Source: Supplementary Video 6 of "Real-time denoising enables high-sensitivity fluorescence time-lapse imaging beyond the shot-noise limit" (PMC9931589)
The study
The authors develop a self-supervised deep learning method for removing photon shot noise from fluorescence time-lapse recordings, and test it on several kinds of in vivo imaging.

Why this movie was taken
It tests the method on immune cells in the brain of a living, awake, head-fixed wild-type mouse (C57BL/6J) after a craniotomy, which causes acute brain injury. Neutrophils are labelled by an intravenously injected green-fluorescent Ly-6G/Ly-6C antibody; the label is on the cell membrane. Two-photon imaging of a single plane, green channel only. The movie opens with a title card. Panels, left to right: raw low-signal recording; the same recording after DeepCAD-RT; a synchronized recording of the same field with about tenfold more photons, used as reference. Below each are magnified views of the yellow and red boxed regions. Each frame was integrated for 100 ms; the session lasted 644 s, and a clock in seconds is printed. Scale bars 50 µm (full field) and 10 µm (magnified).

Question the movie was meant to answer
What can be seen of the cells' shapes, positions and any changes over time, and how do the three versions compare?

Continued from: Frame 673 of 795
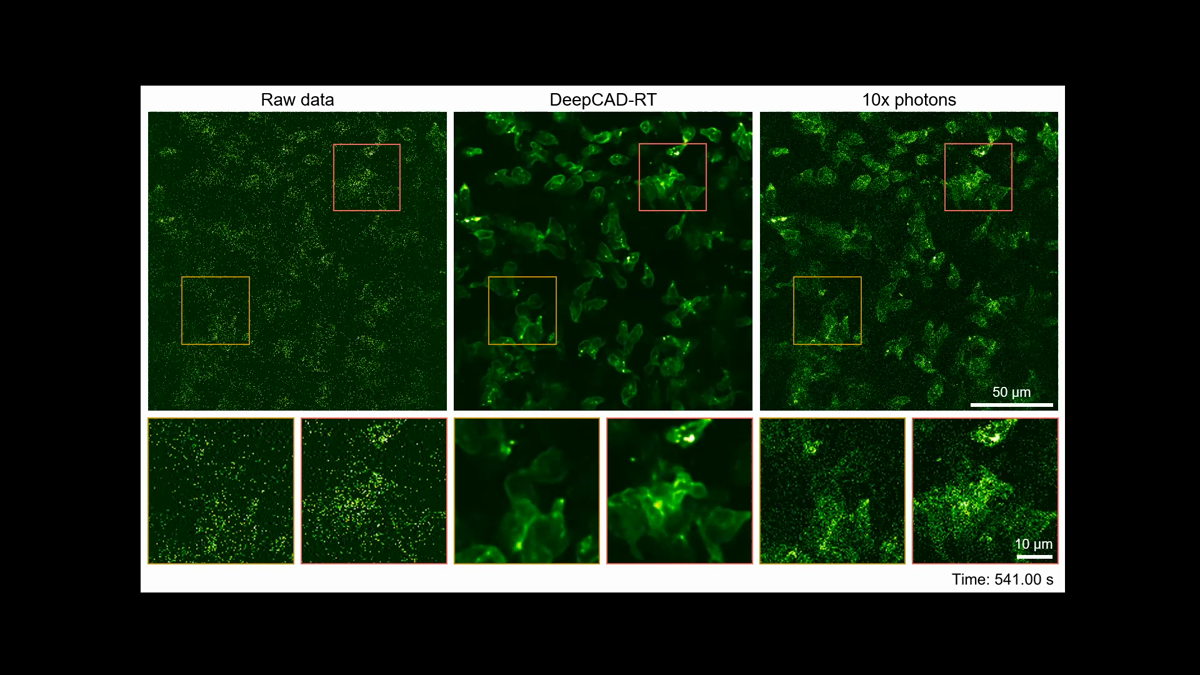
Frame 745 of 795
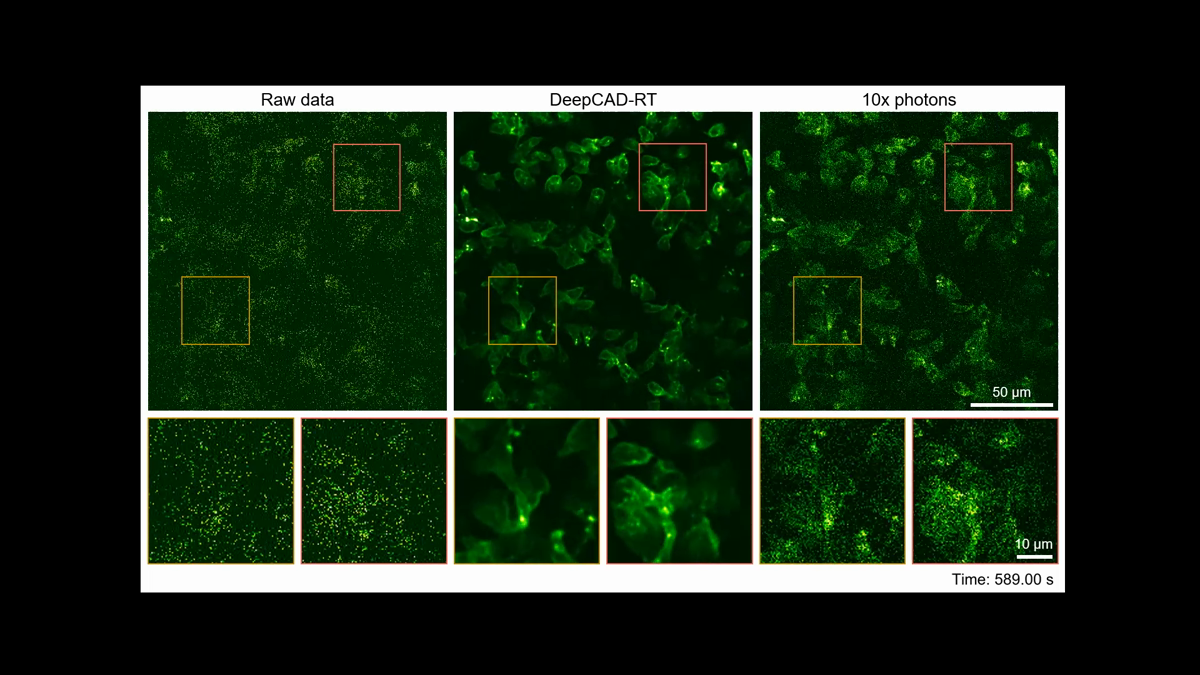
The neutrophils keep crawling, and the red-box contact site pulls into a new shape as cells pass around it. The puncta-loaded cell never joins: it is last clear at the top by about 557 s and only a dim smear by 565 s, by crawling away or leaving the plane. The core's short ridges become a bright band that lengthens downward from about 565 to 581 s, probably membranes pressed or stretched between cells, while a broad, thin-rimmed body spreads to its left. The pointed lower-right cell separates across a dark gap, and a rimmed cell appears above, so turnover continues.

In the yellow box, the released tip moves another 9 µm or so downward, mostly after 557 s, consistent with continued rear retraction. The bright seam shortens to a strongly labelled point, with bodies fanning out above and beside it, so it is probably a shared contact or several rears drawn together. The thin-rimmed lobe above breaks its narrow stalk by about 560 s and crawls off to the upper right as a separate tapered cell, its tail pointing back. Elsewhere, previously separate cells form a continuous column, perhaps along a common path. The reference supports the bright band and point, but not every border.

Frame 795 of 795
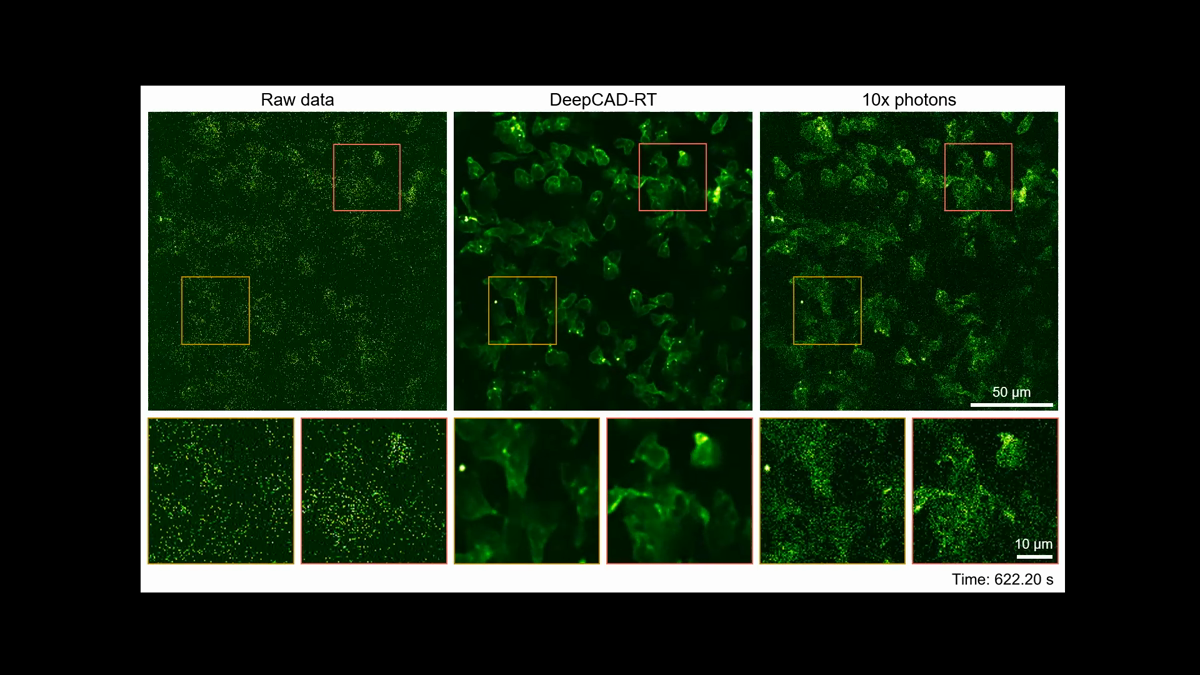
The neutrophils keep crawling to the movie's last frame, and the red-box contact site loosens while a new cell polarizes above it. That cell appears as a dim spot, becomes a rimmed, round profile by about 594 s, then gathers label into a cap at its upper edge from about 600 s. Its body moves roughly 5 µm downward in 28 s with the cap trailing. This is the clearest case yet of label collecting at the rear, probably by cortical flow, although its first appearance could be entry into the plane.

The downward band at the core fades, and bright ridges shift to the site's left edge as thin sheets spread below, so the spotted core was long-lived but not permanent. In the yellow box, the strongly labelled point loses about a third of its brightness by 600 s and keeps fading, while the body above it stays as bright and narrows into a tapered shape, so the contact or rear comes apart without the cell leaving focus. A compact, intense spot appears abruptly inside the left edge at 604.6 s and then drifts about 8 µm in 18 s, partly in jumps. It probably came in from another depth, and at nearly 30 µm per minute it outruns the crawling cells measured here, which favours a loose fragment or antibody clump over a cell's tail. The reference confirms it and the cap, and both appear faintly even in raw data.

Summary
Neutrophils are recruited from blood to injured tissue, where they crawl by pushing an actin-driven front and pulling in the rear with myosin. Here the Ly-6G/Ly-6C antibody outlines their surfaces. Recruitment was already well under way when the clock started at 164.20 s, with dozens of irregular cells present. They were crawling from the start: single steps of 1-2 s look still, but within about 9 s over 40% of the labelled area had shifted by more than 1 µm. Near 172 s the whole brain jolted about 2 µm sideways and sprang back, and smaller jolts recurred. From 175 to 223 s the lower yellow-box cell left its neighbour and moved about 11 µm, roughly 13 µm per minute. The red-box group drew together by about 240 s, lost a cell through a thinning neck near 364 s, gained another by 447 s, and loosened by 622.20 s. In the yellow box, one cell stretched beyond 20 µm by 394 s, leaving a thin strand, and another's bright rear let go after about 500 s. Individual headings varied widely, but the labelled area showed a weak net drift of about 2 µm per minute toward one side, while small isolated spots stayed fixed. Whether cells lie in vessels or tissue remains unknown.

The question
The movie answers this clearly for well-separated cells and partly for crowded ones. Denoised cells have readable rims, tapered rears, spread fronts and changing neighbours (frames 121, 197, 453 and 795). The raw panel shows mainly scattered photons, apart from a few strongly labelled patches. The tenfold-photon reference is still grainy but supports the positions, main shapes and bright spots, including the capped cell and compact spot at frame 795, and it gives nearly the same early cell displacements as the denoised panel. It does not confirm every border within clusters, the faint sheet edges or every faint spot, although those spots persist between denoised frames. Brief sideways jolts blur the image (frame 119). With one plane, cells entering or leaving focus can mimic shape change. The comparison is mostly visual and does not measure denoising error.

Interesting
1. Bright label repeatedly trails moving cells, most clearly in the capped cell between about 594 and 622 s. Cortical flow probably sweeps antibody-bound proteins rearward; other surface proteins, such as PSGL-1 and CD43, move to the rear in polarizing neutrophils (PMC2671458). Folded membrane could look similar. I am fairly confident of the association, not the cause. Test with a uniform membrane dye and monovalent antibody fragments, which cannot crosslink.

2. The red-box site kept a spotted core for minutes while cells joined and left. A local attractant, such as LTB4 or debris, or an adhesive patch could hold it; chance crowding is possible. Confidence is moderate for turnover, low for attraction. Test with volumetric tracking, vessel and dead-cell labels, and LTB4-receptor blockade.

3. The dense upper-left group at 173 s has opened into more separate cells by about 290 s. This could be dispersal, or replacement by cells from other depths. Confidence is low to moderate. Test by tracking sparsely labelled cells in three dimensions, using a genetic reporter to exclude antibody effects on behaviour.

4. In the yellow box, a thin strand joined two bright spots after the cell's front had withdrawn, and one spot was later drawn back about 7 µm. A recoiling retraction fibre would explain this; two unrelated rears passing close could look alike. Confidence is moderate. Test with faster imaging in several planes.

